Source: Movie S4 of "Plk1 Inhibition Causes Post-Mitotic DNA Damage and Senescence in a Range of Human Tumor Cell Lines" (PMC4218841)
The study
The authors block Plk1, a protein that acts throughout mitosis and in DNA repair, in several human cancer cell lines using small-molecule inhibitors or siRNA. They follow cell division, DNA damage and the later fate of the cells in culture, and also test inhibitors in mouse tumour xenografts.

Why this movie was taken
It follows live HT-29 cells (human colon cancer, described as p53-deficient) treated with the Plk1 inhibitor BI 2536 at 10 nM. Movie S3 is the untreated HT-29 control; Movies S1 and S2 are the matching pair for HCT116 cells. This is a single panel of transmitted light in greyscale, called phase-contrast in the paper, with no fluorescent marker. The clock at lower right runs from 00:00 to 003:00:00, read here as days:hours:minutes, which fits the stated 72 h. About 425 distinct frames imply roughly 10 min between them; the interval is not stated. No scale bar is given.

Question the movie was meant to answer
How do individual HT-29 cells behave over three days in the inhibitor, do they enter and complete division, and what becomes of them?

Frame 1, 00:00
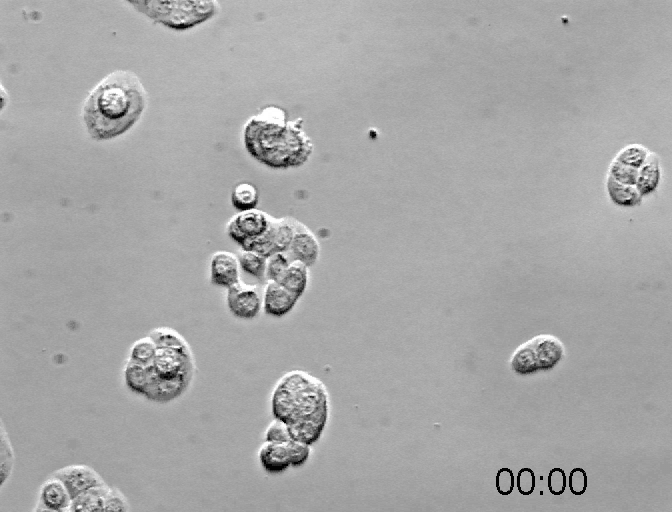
HT-29 cells are colon carcinoma cells that grow as cohesive epithelial islands, held together by cell-cell junctions and anchored to the dish by adhesions. To divide, a cell normally loosens those adhesions, rounds up under cortical tension, aligns its chromosomes on a bipolar spindle, then splits and respreads, with the rounded phase usually lasting about an hour. Plk1 drives much of this sequence: it matures centrosomes, stabilises kinetochore-microtubule attachments and helps trigger cytokinesis. In other work, BI 2536 blocks its ATP site, leaving defective spindles that keep the spindle checkpoint active. The movie asks whether these cells enter mitosis, how long they stay there, and whether they divide, slip out undivided or die. Because p53 is deficient, cells that slip out may lack one brake on further cycling.

At clock zero most cells look to be in interphase: they are attached, fairly flat and packed into islands of two to about a dozen, many with a discernible nucleus. One small, refractile round cell beside the central island could be mitotic, but its size fits a loosely attached or dying cell equally well. The neighbouring clump already carries a bright protrusion and a ragged edge, so some stress or death probably predates any mitotic effect of the drug. Without a chromosome marker, rounding and its duration must stand in for mitotic stage.

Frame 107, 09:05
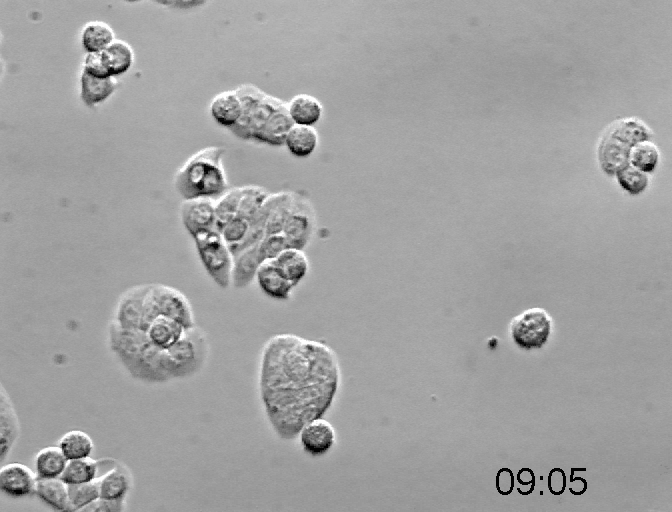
HT-29 cells are entering a rounded state and some are staying there, which fits Plk1-inhibited cells starting mitosis but failing to leave it. The clearest case is the cell at the lower tip of the lower central island, a compact sphere from 01:35 to 09:05. That is over seven hours, against 30 to 40 minutes from rounding to cleavage in untreated HT-29 cells (Movie S3). A round cell on the upper clump lasts as long, and by 09:05 spheres border most islands. Probably faulty kinetochore attachments keep the spindle checkpoint on, holding cyclin B-Cdk1 active and adhesions loosened.

Rounding alone is not proof of mitosis, however. The isolated two-lobed body on the right draws into one rounded outline by about 03:20 while both nuclear outlines and the line between them stay visible, so it is a close pair or a binucleate cell losing its spread. The small round cell beside the central island settles onto its corner within the first hour, which favours loose attachment over mitosis.

Neighbouring interphase cells flatten and spread. I cannot identify a clear division: the two spheres beside the upper clump are each about as large as the earlier single one, suggesting separate rounding. That clump's ragged edge was gone by 01:35, weakening my reading of stress there.

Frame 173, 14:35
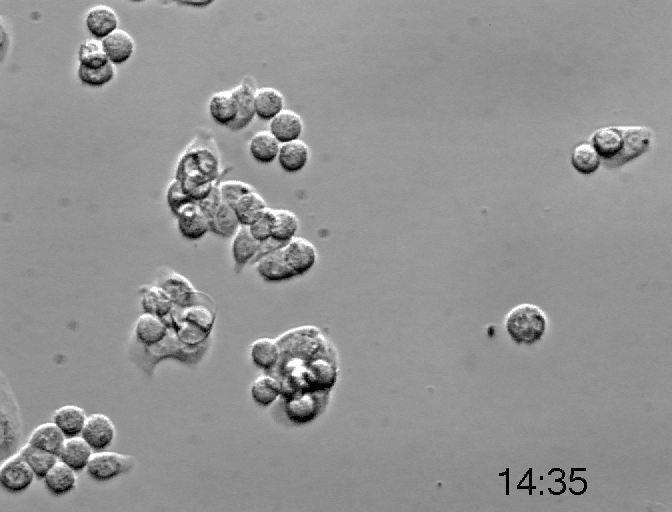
HT-29 cells keep rounding up faster than they respread, as expected if an asynchronous population is reaching mitosis cell by cell and its exit is blocked. In the upper clump two more flat cells have become spheres by 10:55, joining the earlier pair, and all four remain smooth, round and similar in size. The large central island stays flat until about 12:45, then loses its spread margin as several members round. Probably sustained Cdk1 activity keeps cortical tension high and adhesions weak. The smooth surfaces argue against widespread apoptotic blebbing, though drug-induced loss of adhesion remains possible. I see no convincing cytokinesis.

Not every sphere rounded in place: a loose cluster drifts in by 09:55 and settles on the lower central island, so the tip cell can be followed confidently only to 10:55, over nine hours. In the island to its left, a thin-walled bubble swells steadily, perhaps a fluid-filled lumen or the ballooning membrane of a dying cell.

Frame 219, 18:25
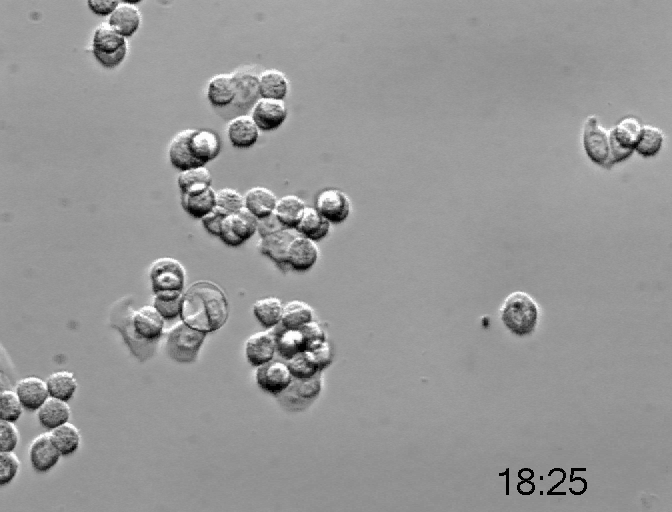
HT-29 cells are still accumulating as spheres, and those that rounded earlier mostly stay round, so the block looks sustained. In the upper clump the chain beside the flat cell has stayed smooth and spherical since 10:55, over seven hours, though two of its members come to overlap. The tapered cell in the lower-left island rounds by 16:35, and the lower central island's broad sheet shrinks to one flat edge under a heap of spheres. The rounded cells still hang together in chains, so cell-cell contacts apparently outlast substrate adhesion.

One lobe of the paired body in the large central island flattens from about 17:15. Slippage, an unseen division or simple uncovering could explain this. The far-right group keeps the same four cells throughout, two flat and two spherical. As the spheres shift aside by 18:25, both flat cells come into clear view with nuclei, so they have stayed adherent in interphase rather than spreading anew.

The bubble stops enlarging by about 16:35 and stays intact around cell-like material as its island opens up. That favours a ballooned, probably dying cell over a shared lumen.

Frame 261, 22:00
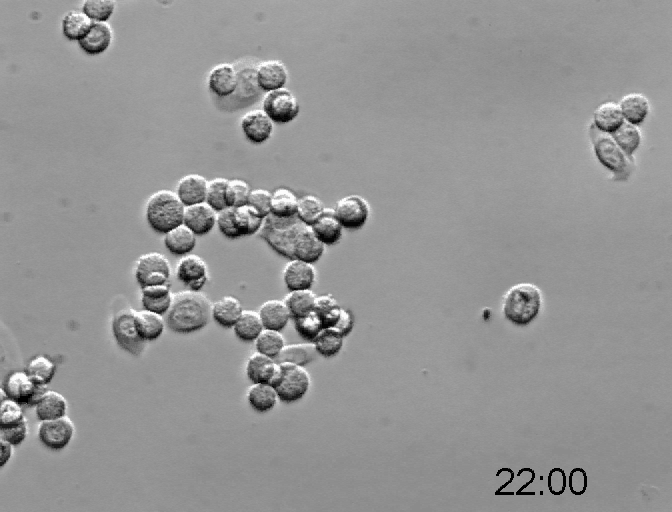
HT-29 cells remain rounded without a convincing division, so the block is holding. The chain of spheres below the upper clump's flat cell has now lasted about eleven hours. Its overlapping members separate by 20:20, then stack again, so they were neither fusing nor dividing. The spheres at the top of the lower central island meet the large island by 19:35, and its heap loosens into a chain, closing an arc by 22:00. Probably weak substrate adhesion lets them be pulled or drift while cell-cell contacts hold.

The ballooned structure collapses between 18:55 and 19:35, leaving a smaller ringed sphere that becomes a compact, knobbly body by 22:00. That strengthens the dying-cell reading, though only one cell shows it and arrest need not be the cause.

A few flat cells with visible nuclei persist, perhaps not yet in mitosis. In the far-right group both flat cells stay attached beside their two spherical neighbours; the outer one draws in briefly around 21:10, then stretches between two anchored ends again, so its adhesions are being remodelled rather than lost. Two spheres are unusually large, possibly polyploid, but DNA content is not visible.

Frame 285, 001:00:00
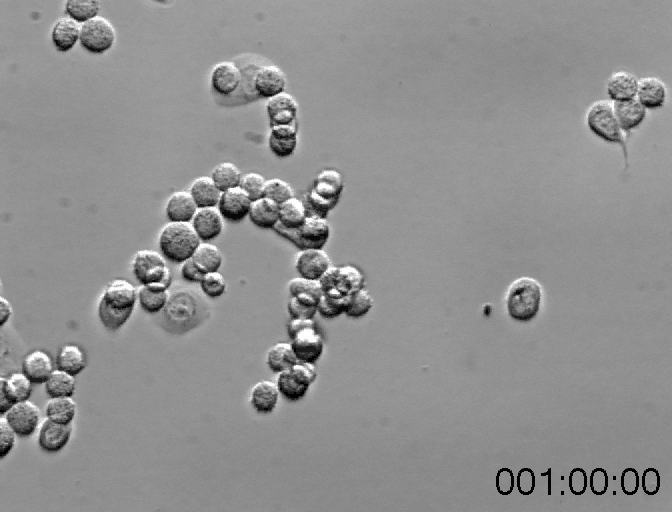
HT-29 cells are still leaving the flat state one at a time, and none of the established spheres shows a convincing exit. The far-right flat cell draws in to a teardrop trailing a thin tail, probably a retraction fibre still anchored to the dish. The tapered cell in the lower-left island becomes a compact ovoid, and the large island's broad sheet narrows to an edge beneath its spheres. Mitotic entry would explain this retraction, but so would general detachment. The arc breaks beside the lower-left flat cell and its free arm folds into the heap, as expected of weakly anchored cells held by their neighbours.

That flat cell instead spreads thinner around a clear nucleus, so adhesion and interphase persist in some cells. The knobbly body left by the collapsed balloon resolves by 22:40 into a wedge and a small sphere, briefly trailing a thread. Fragmentation or separation of two overlapping bodies seems likelier than cytokinesis, given their unequal, small sizes.

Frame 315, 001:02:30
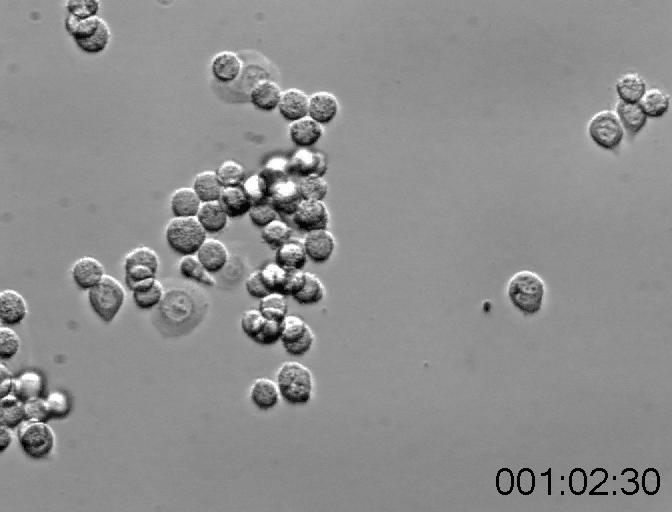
HT-29 cells remain rounded without a convincing cytokinesis, while their hold on the dish weakens further. The upper chain's stack opens into three distinct, smooth spheres by 00:20, so that group has now stayed round for over fifteen hours. The arc's right arm snaps around 00:50, and its pieces recoil into heaps. They later re-form contacts and pile up, some bright cells apparently lifted out of focus. Cells moving as groups this quickly suggests passive drift or pulling through surviving cell-cell contacts, not crawling. The large island's last flat edge retracts, and the far-right teardrop's tail shortens to a stub, as expected of a retraction fibre letting go.

The small sphere left from the collapsed balloon abruptly becomes a wider, faint disc between 01:20 and 01:40. Probably its membrane ruptured and dense cytoplasm leaked out, leaving a ghost; rapid spreading is a weaker alternative. Beside it, the broad flat cell keeps its clear nucleus and thin margin, so it is still in interphase or has returned to it unseen.

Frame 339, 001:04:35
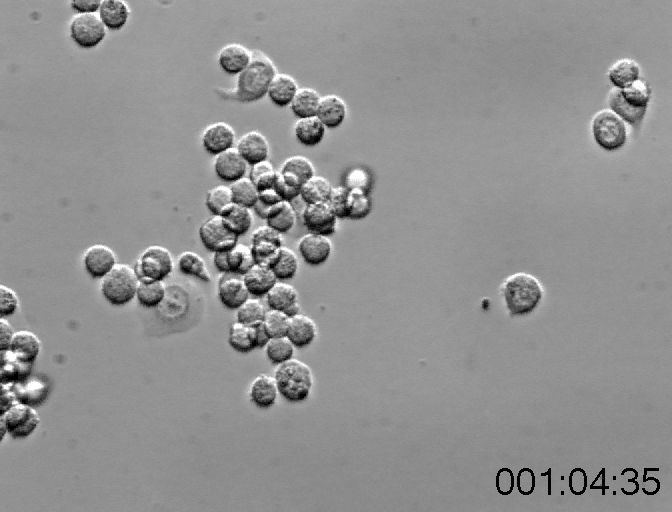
HT-29 cells are still being recruited into the rounded state, and one now gives better evidence that this is mitotic entry. The teardrop-shaped cell beside the lower-left flat cell loses its taper by about 03:15 with a nuclear outline still visible. That outline fades by 03:55, leaving a smooth sphere. This order fits rounding followed by nuclear envelope breakdown, though a focus shift could hide a nucleus. The upper clump's flat cell draws in later, from about 03:55, trailing a tail; its nucleus still shows, so it may be in early rounding or simply losing adhesion.

Established spheres show no clear cytokinesis, and the upper chain has stayed round for over seventeen hours. The raised cells settle and the large island merges with the heap, probably through weak substrate adhesion and persistent cell-cell contacts.

The faint disc becomes angular, sends out thin processes and narrows before disappearing beside the heap. This weakens my ghost reading and favours an attached, spread cell, although a dragged remnant remains possible.

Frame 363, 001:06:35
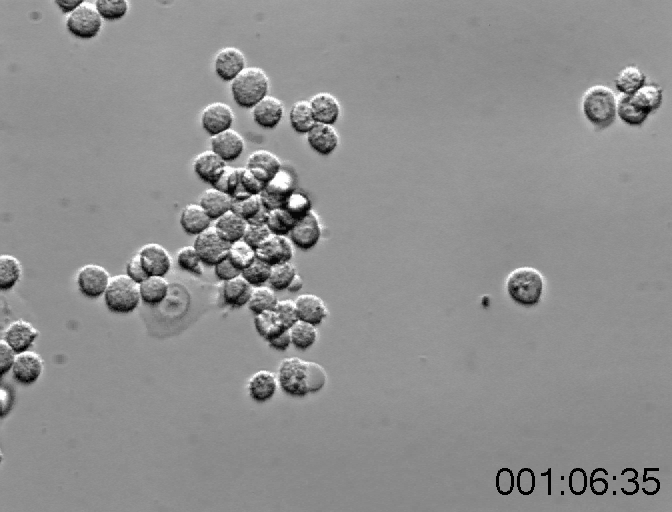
HT-29 cells continue to enter the rounded state, and the upper clump now supplies a second ordered example. Its flat cell keeps its tail and nucleus until 05:15, then is a large, smooth sphere with no nuclear outline by 05:35. That favours mitotic entry over simple loss of adhesion, as I had left open, though focus could still hide a nucleus. The far-right tailed cell also rounds by about 06:15, while its ovoid neighbour still shows a nuclear outline.

The neighbouring spheres, round for over nineteen hours, show no clear cytokinesis; their chain parts by 06:15 between whole cells, so weak contacts are breaking.

The large mottled cell below the heap pushes out a smooth, clear bulge from about 05:15, which enlarges and persists. Probably its membrane has detached from the cortex and filled with organelle-poor fluid, suggesting injury or early death; a clear half beside a granular body does not resemble daughters. The broad flat cell keeps its nucleus and extends its margin toward the heap, still behaving as interphase.

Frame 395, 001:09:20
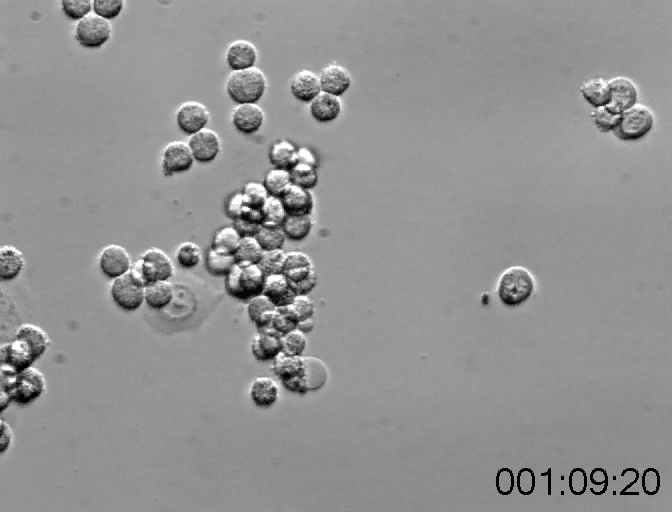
HT-29 cells still hold their rounded state, and a newly rounded cell now gives a cleaner measure of the delay. The large sphere in the upper chain, formed from the flat cell by 05:35, stays smooth, with no furrow or returning nuclear outline, for nearly four hours, well past a normal mitosis. Its older neighbours have been round for over 22 hours. This fits sustained checkpoint arrest, although cytokinesis could be missed inside the crowded heap.

The heap folds into a narrow column. It touches the upper-right trio until about 07:55 and sheds another trio by 08:45, so its weakly anchored spheres are probably moving through making and breaking cell-cell contacts. The flat cell stays put with its nucleus visible.

The mottled cell's clear bulge widens as its granular body becomes more irregular, strengthening the injury reading. In the far-right group two cells become frayed and one shed-trio cell grows a ragged tip, perhaps early blebbing or retraction fibres. Another far-right cell keeps its nuclear outline, so not every rounded cell is in mitosis.

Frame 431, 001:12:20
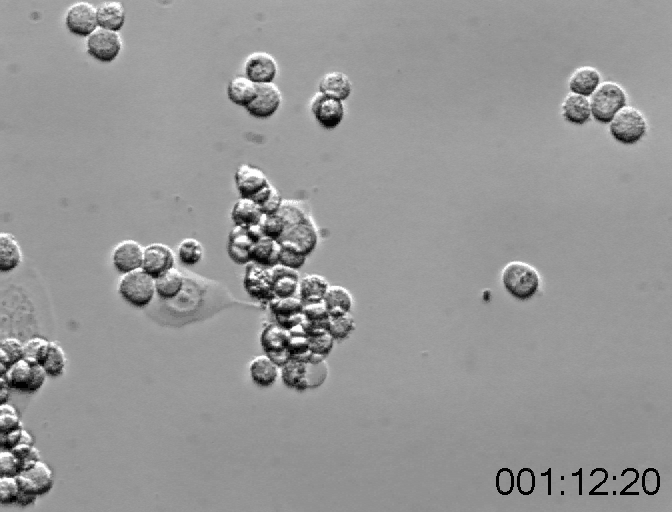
HT-29 cells now offer possible exits from the rounded state, none yet secure. On the upper heap's right flank, a process projects by 10:50, and by 11:50 a large body has flattened around it, with two broad, rounded outlines by 12:20. A cell re-adhering after slipping out of mitosis is one reading. A thin margin already showed on this flank by 08:45, however, so flat cells being uncovered as the heap shifts are at least as likely. In the upper chain, one of the small spheres that has stayed round since the first day shows a ringed internal outline by about 12:20; a nucleus may be re-forming, though focus could mimic this.

Arrest continues elsewhere: the upper chain's large sphere shows no furrow after nearly seven hours. In the far-right group, one cell loses its nuclear outline by about 10:50 while staying round, suggesting mitotic entry. Its two frayed neighbours stay intact, weakening my blebbing reading.

A cell on the heap's left edge turns coarse and knobbly by 11:20, possibly early apoptosis. The broad flat cell keeps its nucleus and tapers into a process reaching the heap, through active protrusion, a pulled contact or both.

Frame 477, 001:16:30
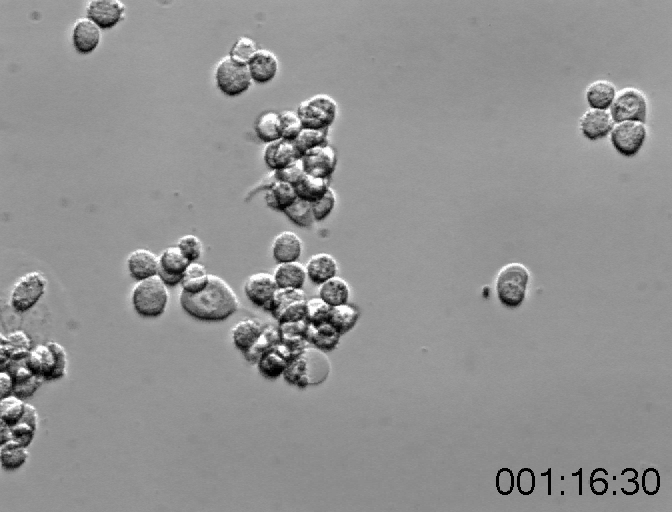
HT-29 cells are shifting between flat and round, but little of this is clear mitotic exit. The broad flat cell, spread for more than a day, stays anchored with a clear nucleus until 15:45, then by 16:30 has pulled in to a compact ovoid and lost its long process. Retraction this fast suggests released adhesions and rising cortical tension, but its nucleus and nucleoli remain visible, so it may be nearing mitotic entry or merely detaching.

In the far-right group, one member of the four widens from about 14:20 with a clear nuclear outline at 16:30. It has kept that outline throughout, so it is an interphase cell re-spreading, not one that slipped. The neighbour that lost its outline by 10:50 stays round, now nearly six hours, as an arrested cell would.

My earlier flattened candidate narrows and becomes hidden as the upper heap moves away and joins the nearby pair; a thin sheet under the heap may be the same cell. The isolated right-hand body gains a one-sided notch and an internal boundary. It began the movie two-lobed with two nuclear outlines, so apposed cells or a binucleate cell changing shape fit better than an abortive furrow. The mottled cell's bulge persists unruptured.

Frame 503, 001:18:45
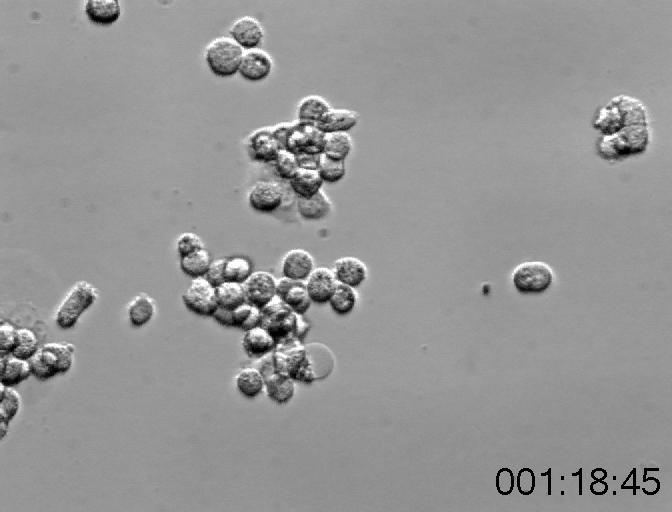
HT-29 cells keep entering the rounded state, and one does so in the order expected of mitotic entry. The formerly broad flat cell becomes a smooth, nearly round body with no nuclear outline by 16:50, then is partly covered as the neighbouring heap joins it. That favours mitotic entry over the simple detachment I left open, although a focus shift could hide the nucleus.

In the far-right group, the two left-hand cells brighten and ride up onto their neighbours from about 17:35, and the four are folded into one coarse, lumpy cluster by 18:45. Probably the group is letting go of the dish and rolling up through its surviving cell-cell contacts; blebbing is possible, but stacked cells out of focus would look equally coarse.

The isolated body elongates into two lobes with a shallow waist, then appears as a smoother oval with two internal outlines. Because it began the movie in much the same form, it is more likely a close pair or a binucleate cell changing shape than a furrow forming and regressing; no separation occurs.

A sphere leaves the lower group whole by 17:30, so its contacts have failed. The mottled cell's bulge remains unruptured.

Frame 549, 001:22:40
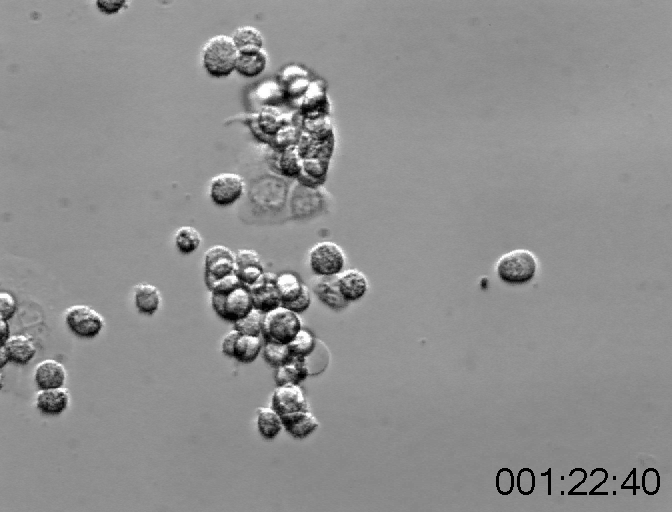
HT-29 cells now show a sphere spreading without dividing. In the trio right of the lower heap, the lowest cell is spherical at 18:45, draws a point by 19:55 and is flat and angular by 22:00, with no furrow or added cell. Probably it slipped out of mitosis: in other work, slow cyclin B1 breakdown during arrest eventually lets Cdk1 activity fall below the level needed to hold mitosis [PMC3006339]. A nuclear outline showed while it was still round, so it could also be an interphase cell that had only lost its adhesion.

Under the upper heap, a raised cell also spreads, and its neighbouring thin sheet is uncovered as the heap moves off. By 22:40 both show nuclei and share a straight boundary, as adhering interphase cells do; they could be daughters from an unseen division.

The far-right group detaches as a unit and meets the upper heap by 19:35. Its cells look round and smooth once there, so they were lifting off rather than dying. The isolated body becomes one smooth oval without separating, so no cytokinesis is completed. Most other cells stay round, so the response is uneven.

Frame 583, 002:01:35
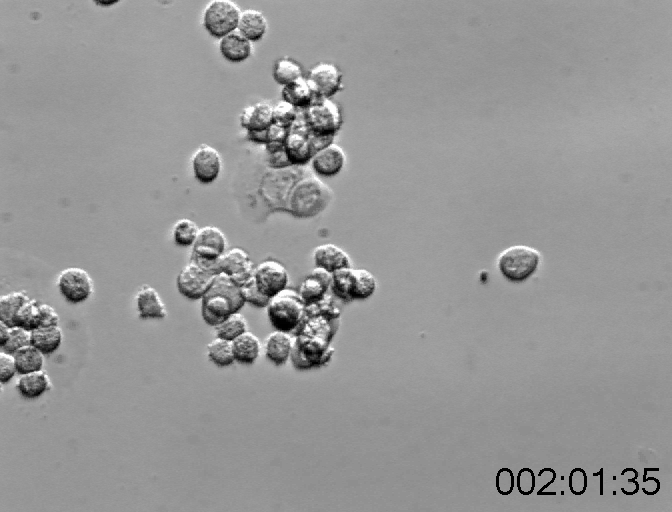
HT-29 cells that seemed to leave mitosis are proving reversible, while a damaged one persists unresolved. The mottled cell's clear bulge, present for over eighteen hours, is covered from about 00:40 as the lower heap folds and coarse, knobbly bodies move over it, but part of its rim still shows at 01:10. So its membrane has probably held, and the cell remains swollen rather than ruptured.

In the nearby trio, the large smooth sphere turns lumpy by about 00:20 and irregular by 01:05 without separating: blebbing, a failed furrow or early slippage could explain it. The cell I took to have slipped draws back to an ovoid by 01:05, so its spreading was brief and that reading is weaker.

The flat pair under the upper heap keep visible nuclei, but the right cell becomes more compact, perhaps re-approaching mitosis. In the lower heap a large cell surrounds a smaller ringed body; engulfment, a vacuole or overlap are all possible.

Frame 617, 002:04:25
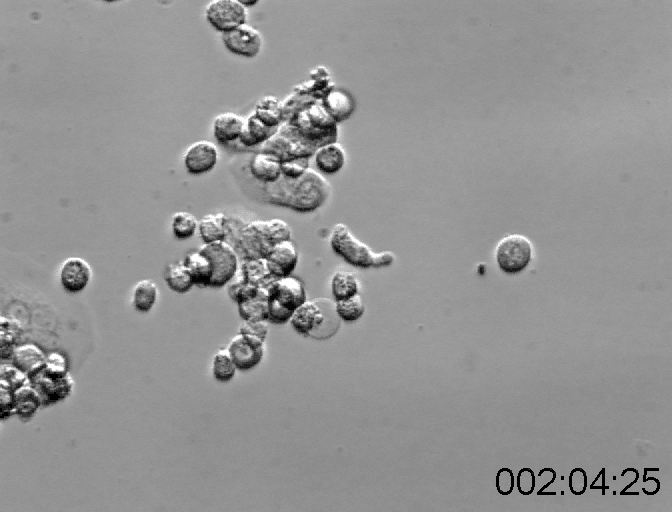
HT-29 cells now give the best-tracked exit from the rounded state. At the top of the field, one of the two small cells beside the large sphere rounded on the first day and has stayed single since. It tapers from about 02:40 and is a flat oval with dark and bright nuclear spots by 03:15. No furrow or added cell appears, so after about forty hours round it has probably slipped out undivided and re-adhered; a neighbour passing over it earlier leaves a little doubt about which small cell it is.

In the lower heap, the mottled cell's clear bulge is uncovered again from about 01:45, unchanged in size, with the knobbly body at its base, so this damaged cell is neither bursting nor recovering. Coarse fragments at the top of the upper heap also suggest death.

In the nearby trio, one cell grows ragged lobes, compacts by 03:05, then stretches into a bent body with a narrow end by 03:25 and stays single. Probably its actomyosin cortex is contracting unevenly, after mitotic exit or early in death.

The smaller ringed body shifts to its large neighbour's edge, favouring overlap over engulfment. The far-left heap again uncovers a broad flat sheet with nuclear outlines, whose history is off-frame. Under the upper heap the right flat cell stays spread, weakening my suggestion of renewed mitotic entry.

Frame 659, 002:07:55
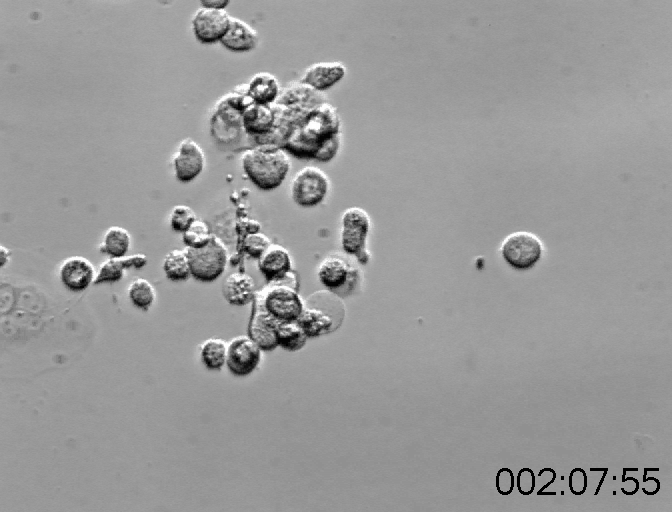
HT-29 cells are now failing more openly, while spread survivors remain attached. In the lower heap, a cell turns knobbly by 06:05, stretches into a lumpy column by 06:45 and is a string of small beads by 07:55. This resembles apoptotic fragmentation, in which caspase-driven contraction breaks a cell into membrane-bound bodies, but caspases are not visible. A cell left of the large sphere also blebs, then extends beaded threads and contracts to a tailed remnant. The mottled cell's thin-walled bulge stays intact.

As the far-left heap leaves, the underlying sheet shows four or more nuclear outlines inside a very wide, thin margin. It could be one giant multinucleate cell, but a flat margin has lain at this edge since clock zero and no cell there was seen to round. An interphase island that never entered mitosis is equally possible, so this is not evidence for slippage by itself.

The flat pair's boundary and two nuclei reappear by 06:05; both retract and separate by 07:25, supporting two cells, with mitotic re-entry or detachment unresolved. The fragments I called dying atop the upper heap look instead like one irregular cell, which separates and becomes compact and tapered.

